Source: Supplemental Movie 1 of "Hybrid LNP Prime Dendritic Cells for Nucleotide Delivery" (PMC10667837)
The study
The authors make lipid nanoparticles of about 120 nm that carry poly I:C (a TLR3 agonist) and a smaller cyclodextrin nanoparticle loaded with a cIAP inhibitor (LCL-161). They test them on dendritic cells and in mouse tumour models, and use fluorescent versions to follow where the particles go in the body.

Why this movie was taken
It is part of the pharmacokinetics work. LNP17Fl, the fluorescent version of the full formulation, and FITC-dextran, the control, were injected intravenously into BL6 mice, and the ear vasculature was imaged serially in the living animal. Left panel: LNP-17Fl (red). Right panel: FITC-dextran (green). The two panels appear to show the same field. The dye behind the red signal is not stated for this movie (Alexa Fluor 555 on the inner particle and/or Atto647N on the lipid). A clock in h:min is printed on each panel, reading 00:10 in the first usable frame and 00:17 in the last; its zero point and the frame interval are not stated. No scale bar is given.

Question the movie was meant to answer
How are the nanoparticle and dextran signals distributed in the ear vasculature over time after injection?

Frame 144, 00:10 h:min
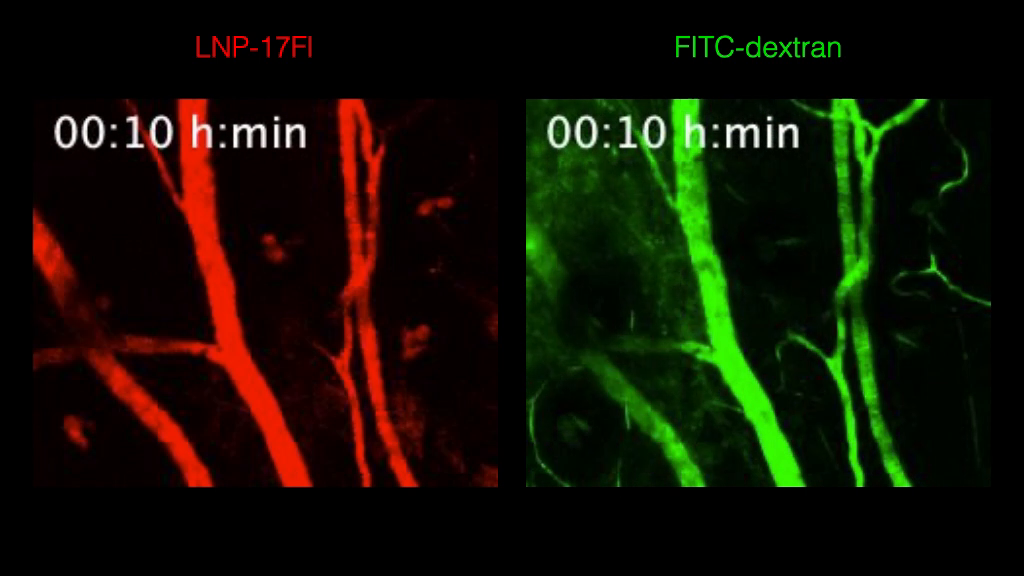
The blood vessels of the mouse ear skin are carrying both tracers in plasma at clock 00:10, so at least part of the nanoparticle dose is still circulating. Skin arterioles feed capillaries around hair follicles and glands, and venules drain them. The widest trunk, joined by a side branch, is probably a venule, and the slim paired vessels may be an arteriole and its companion, though flow direction is not visible. Continuous endothelium normally holds back 120 nm particles, while dextran leaks according to its size, which is not given here. Liver and spleen macrophages usually clear such particles, so the ear serves as a window on blood levels and local leakage.

LNP-17Fl fills the larger vessels with sharp edges and little haze outside, which argues against bulk leakage. FITC-dextran fills the same trunks and also outlines thin capillaries, including one curving around a probable follicle. LNP-17Fl barely shows these capillaries although the trunks are saturated. The particles easily fit through, so either slow capillaries do not yet hold particle-bearing plasma or the signal there is too weak to show. Dextran haze on one side could be early leakage or skin autofluorescence. The paired LNP-channel patches between vessels resemble sebaceous glands, possibly autofluorescent; without a pre-injection frame, uptake cannot be excluded. Trunk saturation could hide small concentration changes.

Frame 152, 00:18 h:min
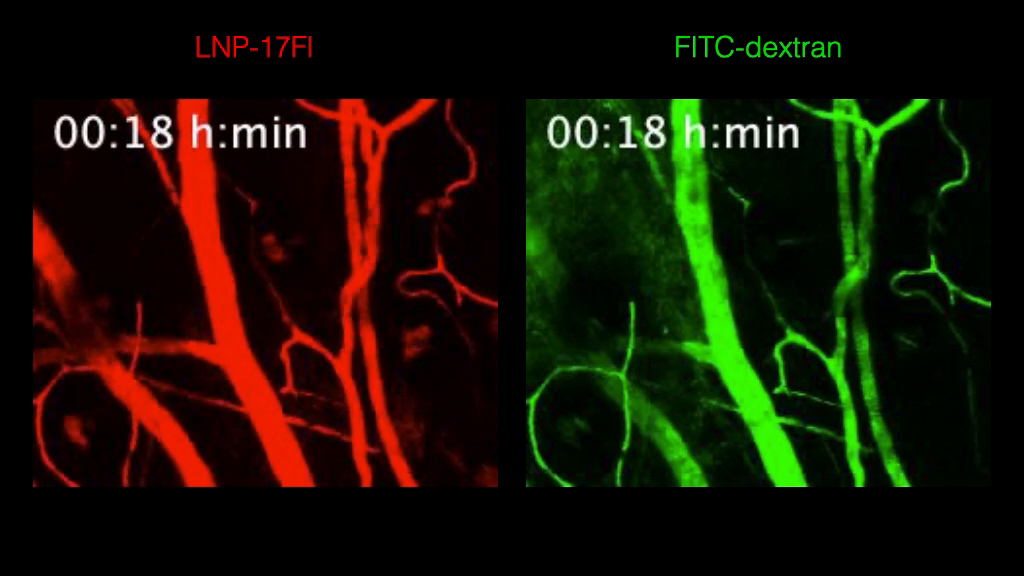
LNP-17Fl now spreads from the large vessels into the skin capillaries, so the particles are circulating through the finest vessels too. By 00:13 they mark the fork at the top of the paired vessels, the hairpin beyond them and the small loop beside them. Later they trace the ring around the probable follicle and a thin link between vessels.

The particles probably reach these capillaries late. FITC-dextran already outlined the hairpin and much of the ring at 00:10, and by 00:18 it has only about doubled there, whereas LNP-17Fl has risen from near background to a clear outline. Large-vessel blood mixes within a minute or so, but slow or intermittently stalled capillaries keep older plasma for longer, so gradual replacement by particle-bearing plasma fits. Focal drift toward the capillary layer, or returning flow, probably adds to it, because the small loop gains both tracers together and the dextran capillaries sharpen.

Capillary edges stay crisp, with no spreading LNP haze, and the dextran haze has not grown, so neither tracer shows progressive leakage. The gland-like patches do not brighten, which favours autofluorescence over ongoing uptake.

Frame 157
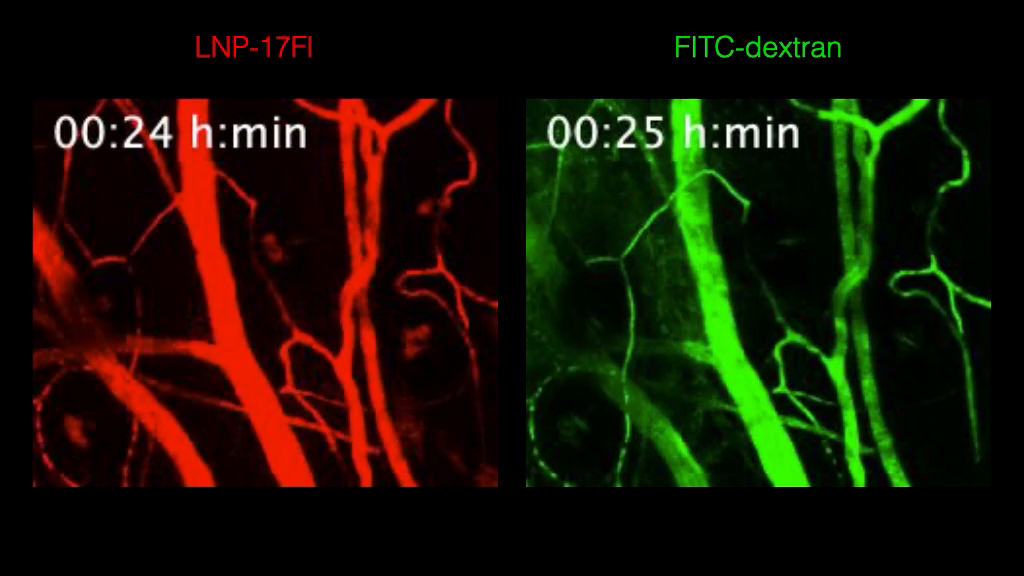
More skin capillaries come to carry plasma with both tracers, and red cells are probably passing through them in single file. Near the follicle, a short segment and a thin upstream or downstream link appear by 00:22. An arch over the trunk follows by 00:24, and by 00:25 dextran also fills the capillary down toward the ring, which had ended abruptly. The trunks and several neighbouring capillaries hold their shape, so local reperfusion looks more likely than focal drift for these vessels. Drift could still contribute, since the upper-left dextran haze dims slightly.

The follicle ring changes from continuous to dashed in both channels. Red cells exclude plasma tracers, so the gaps probably mark cells between stretches of plasma; their speed cannot be read.

LNP-17Fl follows dextran into these vessels with crisp edges and no spreading haze, so it still behaves as an intravascular tracer. LNP-17Fl is weaker in the descending link, but the panels' clocks differ by a minute here.

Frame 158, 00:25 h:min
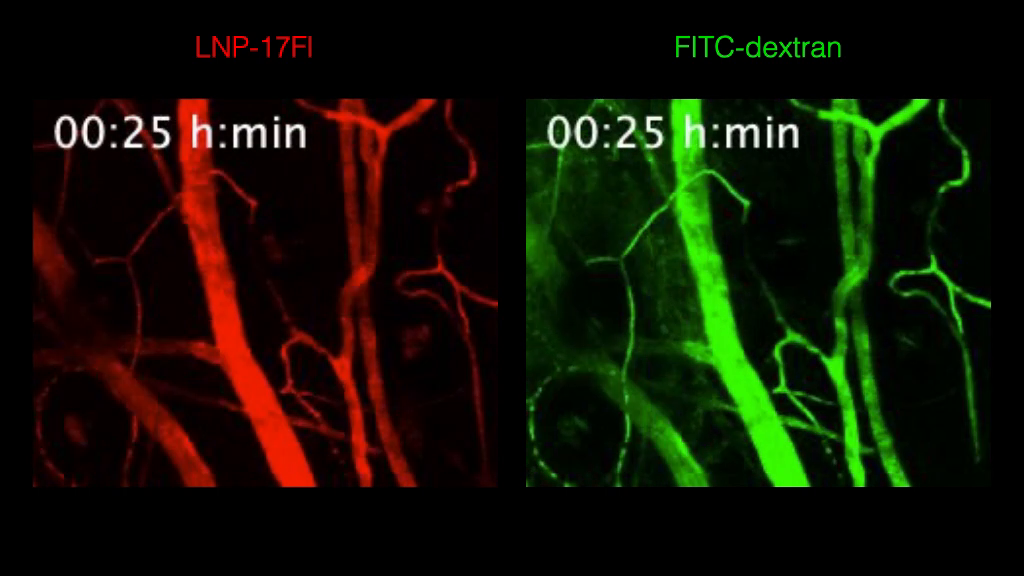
LNP-17Fl now fills the capillary descending toward the follicle ring as a continuous thread, matching FITC-dextran at the same clock time. Its weaker signal there in my last note therefore reflected the one-minute offset between panels, not exclusion of the particles. The dextran panel still shows its 00:25 image, so it offers no new time point.

The blood has not suddenly lost its particles. Between 00:24 and 00:25 nearly everything else in the LNP channel falls to about half in one step: the unsaturated vessels, the follicle ring and the gland-like patches alike, while dextran in the same field hardly changes. Clearance would spare the glands, and a focus shift would alter both tracers, so the LNP detection or display was probably turned down. LNP levels before and after this step cannot be compared directly.

The descending capillary gains LNP despite that drop, which supports real refilling. The less saturated trunk now looks mottled, perhaps from red cells displacing plasma. Vessel borders remain free of spreading LNP haze, so there is still no visible leakage.

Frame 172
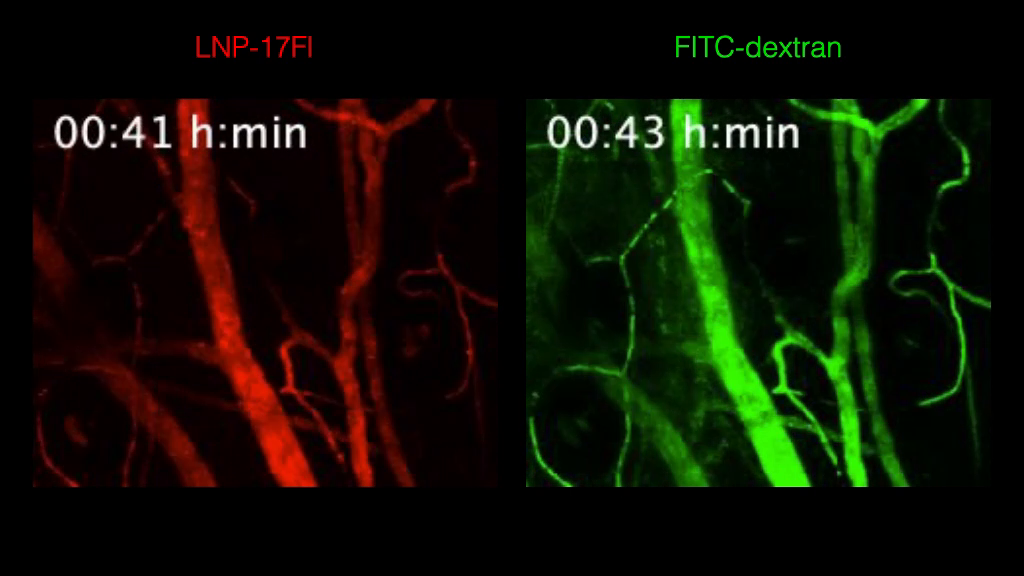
The blood is losing both tracers, LNP-17Fl faster. Between 00:25 and 00:41 the upper trunk loses over a third of its LNP signal and roughly a quarter of its dextran signal, and the side branch, paired vessels and fine capillaries dim gradually too. The shared part could be plasma clearance or a small focus shift; the extra LNP loss favours removal of particles. In mice, liver Kupffer cells take up many circulating nanoparticles (PMC2146996), outside this field. The gland-like patches also fade, by unequal amounts, so some focus or detection loss remains likely. The saturated lower trunk could hide a further dextran decline.

From about 00:36 the trunk shows small LNP-bright specks, clearer at 00:41 and some near the wall. These may be particles bound to endothelium or carried by leukocytes, but dextran also turns mottled, so uneven red-cell packing could contribute.

The rightmost capillary now sends both tracers into a curved branch, visible by 00:41, while its straight continuation is faint, suggesting that flow was rerouted. The arch over the trunk breaks into dashes, consistent with red cells separating plasma. No clear LNP haze spreads outside the vessels.

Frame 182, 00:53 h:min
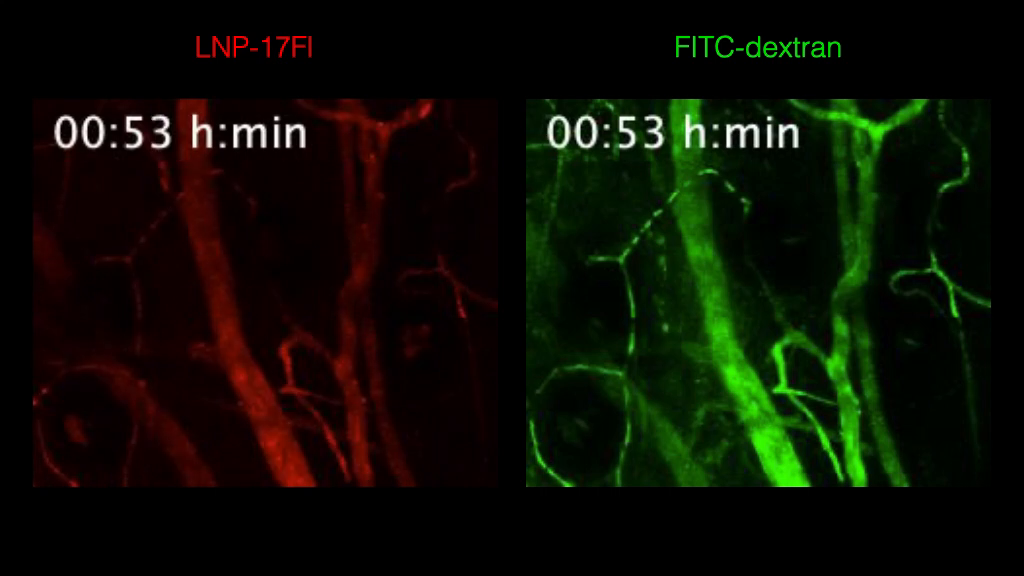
The blood keeps losing both tracers. Between 00:41 and 00:53 LNP-17Fl in the trunk falls by about half and FITC-dextran by a third or more, while the gland-like patches stay about as bright, which makes general detection loss less likely. Because dextran falls too, part of this loss is shared, through plasma clearance or a small focus change; the side branch fades to a stub as the follicle ring stays sharp. The larger LNP loss still points to faster particle removal.

The rightmost capillary network switches route again. At 00:44 dextran fills the curved branch and a thin link toward the loop beside the paired vessels. These fade over the next five minutes as tracer returns to the straight continuation, so the earlier rerouting was temporary; changing arteriolar tone or red-cell plugging could cause this.

LNP specks in the trunk change position between images, favouring moving cells or clusters, but those at the side-branch stub recur and may be retained. Dextran shows dots beside the trunk, perhaps perivascular macrophages, without clear LNP counterparts. The tissue between vessels brightens slightly in both channels, too little to call a leak.

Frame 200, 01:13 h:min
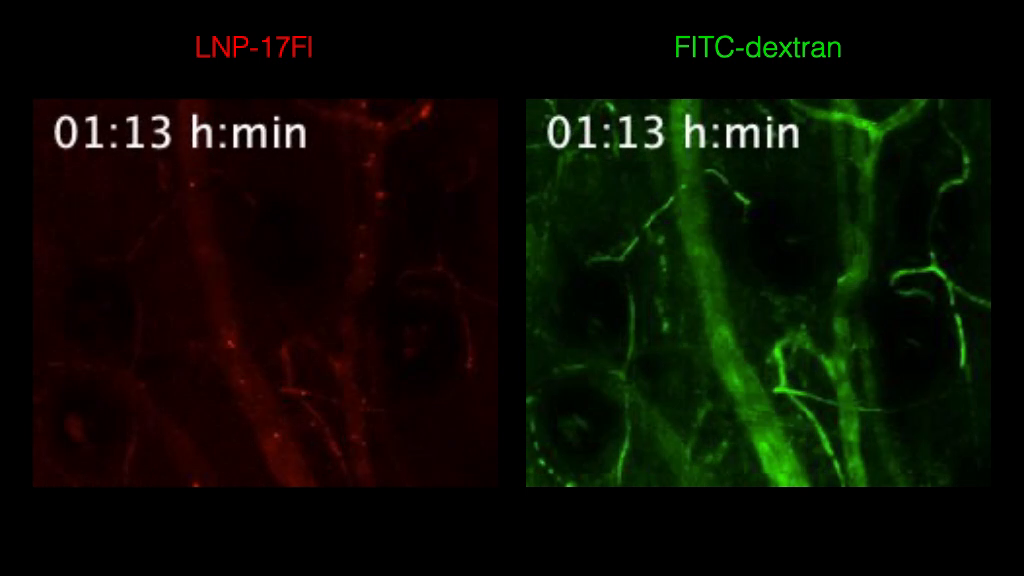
The blood has now lost most of its free LNP-17Fl, leaving part of it in specks, while a diffuse signal builds in the tissue. Trunk and paired-vessel LNP falls steadily to a faint haze by 01:13, while the patch inside the follicle ring stays visible. FITC-dextran also declines but still fills these vessels, so the particles appear to leave plasma faster.

Between the vessels, background rises by more than half in both channels and leaves the follicles as dark discs. Blur from the vessels should fade as they dim, so slow leakage of particles, shed dye and dextran into the dermis is possible. A gradual focus change could also contribute, and no single vessel shows a leaking front.

As the plasma dims, LNP specks stand out along the upper paired vessel and its junction. Several hold their places from about 01:00 to 01:13, at least one without a clear dextran counterpart, so uneven red-cell packing is a poor explanation there; particles held by endothelium or by adherent leukocytes are more likely. Trunk specks still change position.

Dextran leaves and re-enters the arch over the trunk and the right-hand hairpin, consistent with intermittent capillary flow. Dextran-bright grains beside the small loop become clearer, possibly perivascular macrophages.

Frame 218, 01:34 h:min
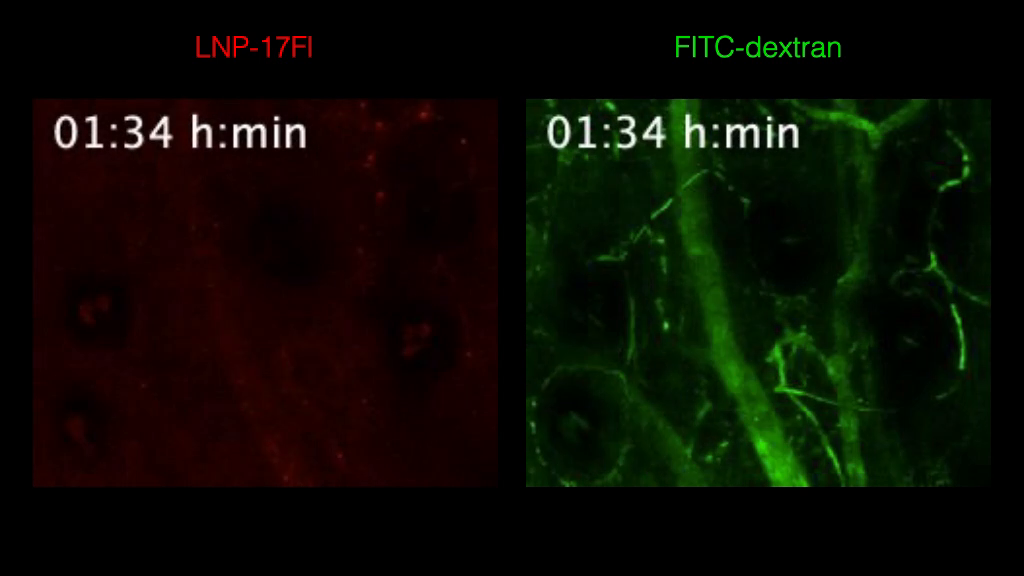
The blood has now cleared nearly all visible free LNP-17Fl. The trunk sinks almost to the level of the surrounding skin by 01:34, both because its plasma empties and because the tissue around it brightens, and the fine capillaries lose their LNP outline. FITC-dextran declines less and still defines both. Specks remain along the upper paired vessel and its junction, several near their 01:13 positions, supporting retention by endothelium or adherent leukocytes. Brighter specks at 01:31 are gone three minutes later, so others probably move with blood or on cells.

The diffuse LNP signal between vessels climbs a little further, to about three times its 00:25 level, while dextran background levels off. Slow tissue accumulation of particles or shed dye is therefore plausible, though a focus change could mimic part of it. The follicle-centre patches and a third at the upper-left follicle brighten abruptly at 01:34, after a brief dip of both channels at 01:32, which fits gland autofluorescence with a focus shift rather than delivery.

Dextran connects the right-hand capillary to the small loop from about 01:15 until 01:26, then the link breaks again, while the hairpin thins and becomes beaded. Capillary perfusion therefore keeps switching.

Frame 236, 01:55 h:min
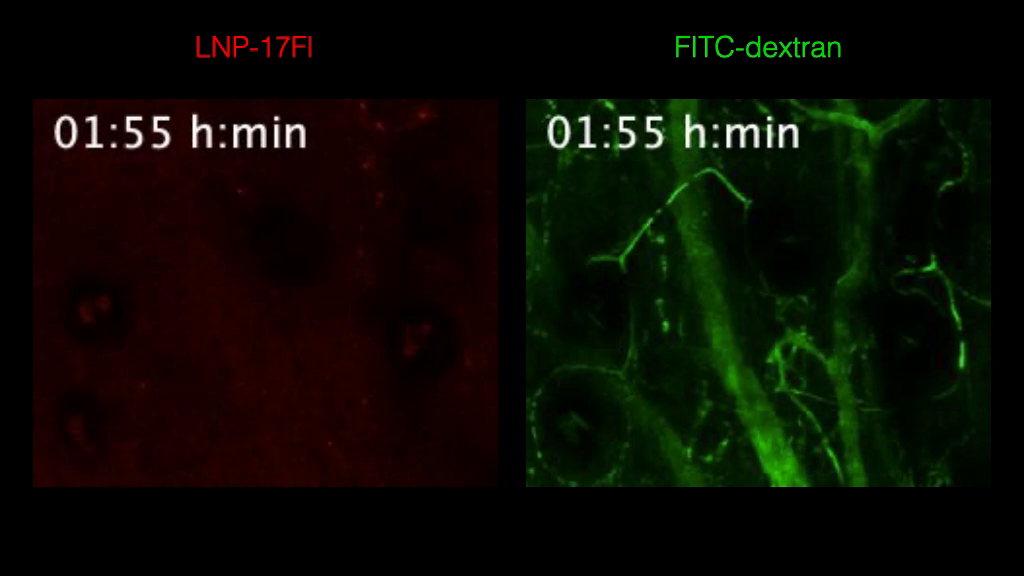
The blood now carries almost no detectable free LNP-17Fl: by 01:55 the trunk can hardly be told from the surrounding skin, while FITC-dextran, though slightly dimmer, still fills it. What remains of the particle signal in the vessels is mostly specks. Those along the upper paired vessel and its junction persist in roughly the same places, though dimmer, strengthening the case for retention by endothelium or adherent leukocytes. Bright specks in the trunk at 01:38 are gone three minutes later, so they were probably carried by blood.

The diffuse LNP signal in the dermis has stopped rising and holds steady as plasma empties, whereas dextran background starts to fall. Tissue retention of particles or released dye would do this. The follicle-centre patches also hold steady, which favours autofluorescence there.

Capillaries keep switching between states. Dextran in the arch over the trunk becomes nearly continuous at 01:41, breaks at 01:44, then refills by 01:55; the right-hand hairpin fills, then thins and beads from 01:48. Dextran-bright grains beside the trunk stay fixed and keep brightening while plasma dextran falls. Plasma trapped in a stalled capillary should not do that, so uptake by perivascular macrophages fits better; in mouse ear such cells become visible within hours of injecting large dextran (PMC4961461).

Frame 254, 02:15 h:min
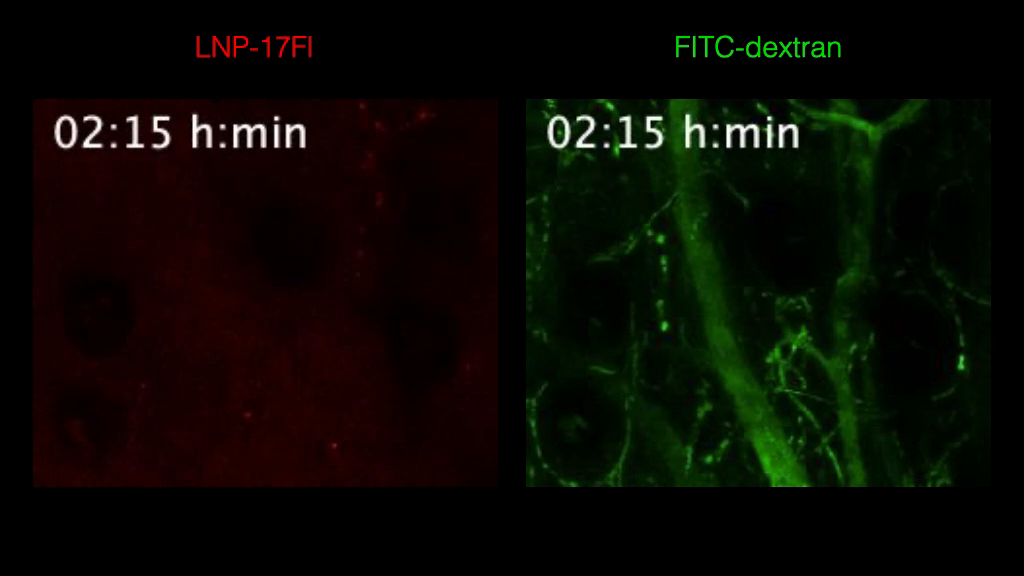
The blood still holds dextran but almost no free LNP-17Fl, so the gap in plasma persistence between the two tracers remains at 02:15. The diffuse LNP signal in the dermis stays nearly level while dextran background keeps falling, so the two also differ in tissue persistence.

LNP specks along the upper paired vessel and its junction keep roughly their earlier positions, further supporting retention. At 02:00 at least two much larger LNP-bright bodies, about twice as wide as a capillary, appear along the paired vessels without dextran counterparts and are gone in the next images; they are probably leukocytes that had taken up particles, or particle clumps, passing in blood. Another speck near the lower paired vessel recurs at 02:02 and 02:15, perhaps a second retention site, while one in the trunk appears only at 02:15.

The capillaries carry less dextran. The arch thins and breaks by 01:58, partly refills, then fades, while the right-hand hairpin shrinks to beads, suggesting intermittent plasma flow. However, the last fading coincides with abrupt loss of two follicle-centre patches after 02:12, so a slight focus change probably contributes.

Dextran-bright grains beside the trunk and small loop brighten as capillaries dim, which favours macrophage uptake over flowing plasma.

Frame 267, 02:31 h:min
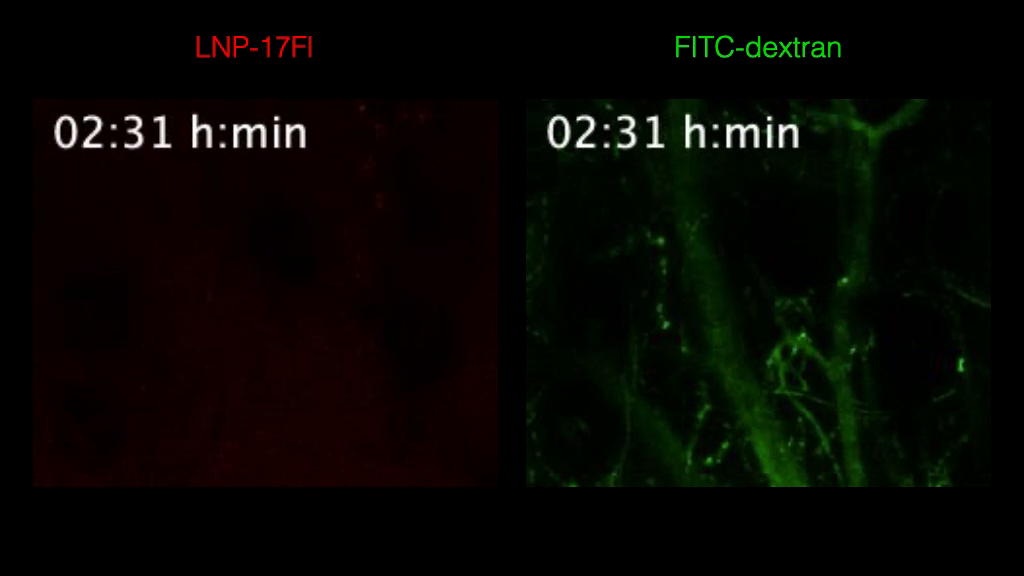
The blood appears to keep losing FITC-dextran, but this decline cannot be read as clearance alone. The upper trunk dims unevenly, recovers slightly at 02:26, then drops sharply by 02:31, when the LNP channel's tissue background, the follicle ring and the dextran-bright grains darken together by roughly a third. Loss this fast in vessels and tissue together points to focus or detection, on top of slow plasma clearance.

The arch over the trunk fades first, mostly between 02:21 and 02:24, while the trunk stays well filled, so reduced capillary perfusion may contribute there. Dextran-bright grains beside the trunk outlast it, fitting macrophage uptake.

LNP specks along the upper paired vessel persist despite the darker image, supporting retention, whereas those in the lower trunk vanish by 02:21. Another speck recurs until 02:27 at the brightest dextran bead of the right-hand hairpin. A phagocyte holding both tracers or a plugged capillary could explain this, as could signal crossover. Before the final drop the diffuse dermal LNP signal ebbs only slightly and still spares the follicles, whereas dextran background keeps falling.

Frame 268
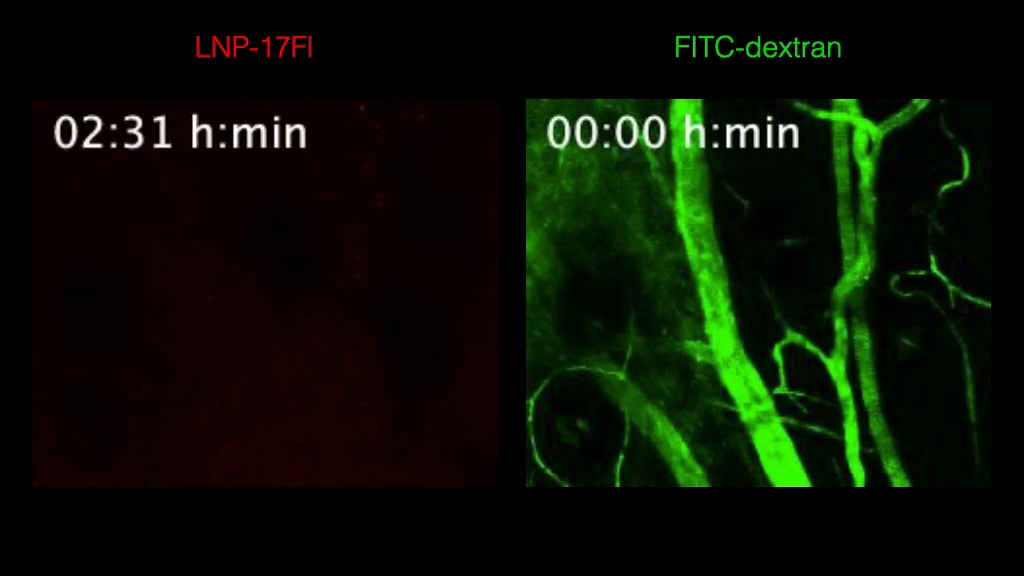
The skin did not refill with dextran: the FITC-dextran panel has restarted at 00:00 while the LNP-17Fl panel still shows 02:31, so this interval contains no new event.

The restart does allow a start-to-end comparison for dextran. Plasma already carries it brightly at 00:00, so this image is not a pre-injection baseline. By 02:31 the same vessels are much dimmer, consistent with slow clearance, but the paired vessels have also blurred together, so focus drift and the last drop in brightness exaggerate the loss.

The haze beside the trunk is already strong at 00:00 and nearly gone by 02:31, leaving early leakage or autofluorescence as its source. Tissue elsewhere was dark at 00:00 and is almost as dark at 02:31, so the two ends alone would hide the dextran background that built up there until about 01:20 and then ebbed. In contrast, the grains beside the trunk are not evident at 00:00, which supports gradual dextran uptake, probably by perivascular macrophages. The small loop also gains branches by 02:31, through recruitment or a changed focal plane.

